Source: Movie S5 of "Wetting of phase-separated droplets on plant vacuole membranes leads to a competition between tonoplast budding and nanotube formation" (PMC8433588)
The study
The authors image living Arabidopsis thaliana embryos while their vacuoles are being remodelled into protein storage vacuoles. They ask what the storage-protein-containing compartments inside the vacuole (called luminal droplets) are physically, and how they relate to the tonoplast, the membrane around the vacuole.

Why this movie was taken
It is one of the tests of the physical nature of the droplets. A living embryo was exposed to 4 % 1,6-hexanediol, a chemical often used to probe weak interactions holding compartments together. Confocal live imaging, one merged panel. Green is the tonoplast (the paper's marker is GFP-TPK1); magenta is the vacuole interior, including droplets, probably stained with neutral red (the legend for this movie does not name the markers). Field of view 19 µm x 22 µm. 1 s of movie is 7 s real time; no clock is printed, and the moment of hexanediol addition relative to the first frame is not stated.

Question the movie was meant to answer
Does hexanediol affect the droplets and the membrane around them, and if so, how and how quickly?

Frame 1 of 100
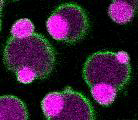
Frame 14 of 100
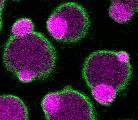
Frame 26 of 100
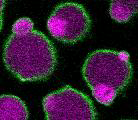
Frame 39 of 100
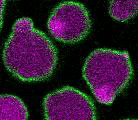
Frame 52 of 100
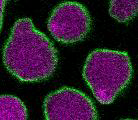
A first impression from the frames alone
Order of dissolution seems to follow how much droplet each vacuole holds relative to its lumen. Seen: the lower vacuole (one medium droplet, large lumen) clears by about frame 29 and the left vacuole by about frame 43. The top and right vacuoles, whose droplets are large for their lumens, clear last, at about frames 57-65. Rough profile diameters at frame 1 put droplet volume near a tenth of the vacuole or less in the early ones and nearer 0.15 in the late ones. Established: when a solvent raises the saturation concentration, compartments with the least total protein per volume leave the two-phase region first. Inference: each tonoplast-bound lumen may act as its own closed phase diagram as hexanediol rises. This offers a cause for the vacuole-specific order that the notes leave open, and it could let the tiny droplet of the right vacuole survive in a lumen kept saturated by its large partner. There are only four vacuoles in one plane, and the lower one is cut by the field edge.

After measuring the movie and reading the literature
Storage vacuoles lose droplets at different times
In one plant embryo bathed in a dissolving chemical, equally large protein droplets vanished about twice as late in two vacuoles as in a third, but the movie cannot tell whether those vacuoles held more droplet material for their volume or simply felt the chemical later.

Two things limit this finding. The tests that would prove its cause (frames before hexanediol, z-stacks, tagged storage protein, many vacuoles) cannot be run on these files. And the two that could be run went against it or did not separate it: total stain does not differ between early and late vacuoles, and a simple delay explains the curves.

Seen: in 4 vacuoles of one embryo movie, 6 droplets vanish at different times. Area falls to a tenth at frames 19 (left-bottom), 25 (lower), 34 (left-top), 36 (right-small), 47 (top) and 52 (right-big). Lumen staining, independent of droplet outlines, plateaus at 35 and 41 in lower and left, and at 53 and 55 in top and right. Droplet size alone does not explain this: three droplets of about 21 px clear at 25, 47 and 52. The tiny right droplet outlives 3 of 3 larger ones in early vacuoles by area, but 2 of 3 by intensity. Within a vacuole the smaller droplet clears first, 2 of 2.

The volume-fraction ranking holds only for the top vacuole (0.14-0.18). Right (0.09-0.10) overlaps left (0.07-0.10), and lower is cut. Visible droplet volumes are nearly equal in all four.

The proposed cause is that vacuoles with least protein per volume leave the two-phase state first. Yet after dissolution all four reach nearly the same stain level (96.8-102.8). Late vacuoles instead start with paler lumens, so no single saturation level is shared. Final-to-initial lumen ratio does track plateau time (r 0.94, n 5), but this is partly arithmetic. A 13-frame shift brings both late lumens onto the left one almost to the noise, and a spatial plane fits plateau times with R2 0.98, though 6 % of permutations do as well. The upper-right and right-small droplets depart from that plane, and onset is hidden before frame 1. I put delay or dose at 45 %, closed-compartment depth at 30 %, vacuole chemistry at 20 %. Neutral red is probably the stain and is not the protein.

In washout movie S7, three of four vacuoles re-enter in the order of this ratio; the edge-cut fourth does not, and the palest go first. S6 is the same recording; S3 has no hexanediol.

The paper states only that droplets dissolve and return; both figures and the supplement lack any timing by vacuole. The nearest opened work measures phase volume against distance from the binodal in PEG-dextran. What remains new is a measured stagger between vacuoles in one movie, cause open.

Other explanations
1. Closed phase diagram per vacuole, the reader's idea (about 30 %). FOR: top has the largest droplet fraction and is late; final/initial lumen ratio is 1.18 lower-left, 1.30 left, 1.33 lower, 1.45 right, 1.52 top against plateaus 23, 41, 35, 55, 53 (r 0.94; Spearman 0.8, p 0.10; n 5). AGAINST: total stain equal in 4 of 4, contrary to 'least total first'; lumens that coexist with droplets differ at the same frames 8-18 (71.5 top to 84.6 lower), so there is no single saturation level in stain units; right and left fractions overlap; the ratio is largely arithmetic because lumens rise at similar rates; a delay gives the same ratio. In S7 (4 vacuoles), ratios upper-left 1.44, right 1.29, lower-left about 1 match onset frames 12, 50, 112, but the edge-cut upper-right (1.83) does not come first (14, not sustained), end lumens are not at equilibrium, and the palest, not the brightest, vacuoles condense first.
2. Vacuole chemistry (pH, ions, protein mix) setting different saturation levels (about 20 %): fits equal totals with unequal lumens; nothing measured.
3. Droplet size alone: rejected across vacuoles, valid within them.
4. Focus or shape change (under 5 %): lumen curves, without droplet outlines, give the same early and late groups.
TESTS THE CLAIM NEEDS: pre-addition frames, z-stacks, tagged storage protein, known flow direction, many vacuoles. None can be run on these files.

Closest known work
PMC6465328 (opened, passages) is nearest: for PEG-dextran, phase volume fraction is measured against distance from the binodal; same principle, but by titration in vitro and not as dissolution timing between compartments. PMC8433588 (opened): source; same movie, dissolution stated, no order. PMC11733949 (opened, passages): condensate volume during salt-driven dissolution with Flory-Huggins theory; bulk, no sister organelles. PMC11374812 (opened, passages): formation-dissolution cycles in synthetic compartments; no order against volume fraction in the passages read. PMC8369800 (opened, passages): hexanediol time course in cells; no compartment order in the passages read. PMC4348177 was unavailable, a lead only. Left as new: only the measured vacuole-linked stagger in one embryo movie, cause open.

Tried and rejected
Rejected: droplet size alone across vacuoles; a shared saturation level in stain units; total stain as the ordering variable (the brightest, lower-left vacuole of S5 plateaus first). Withdrawn from my first draft: that near-simultaneous lumen onset speaks against a delay; the fitted onset is at the first frame, so it is censored, and the shift test favours a delay. Not trusted: stain mass balance for exact fractions (clipping). Not rejected: spatial gradient. S7 as a repeat of the depth idea: 3 of 4 vacuoles in order, 1 against, partly circular.

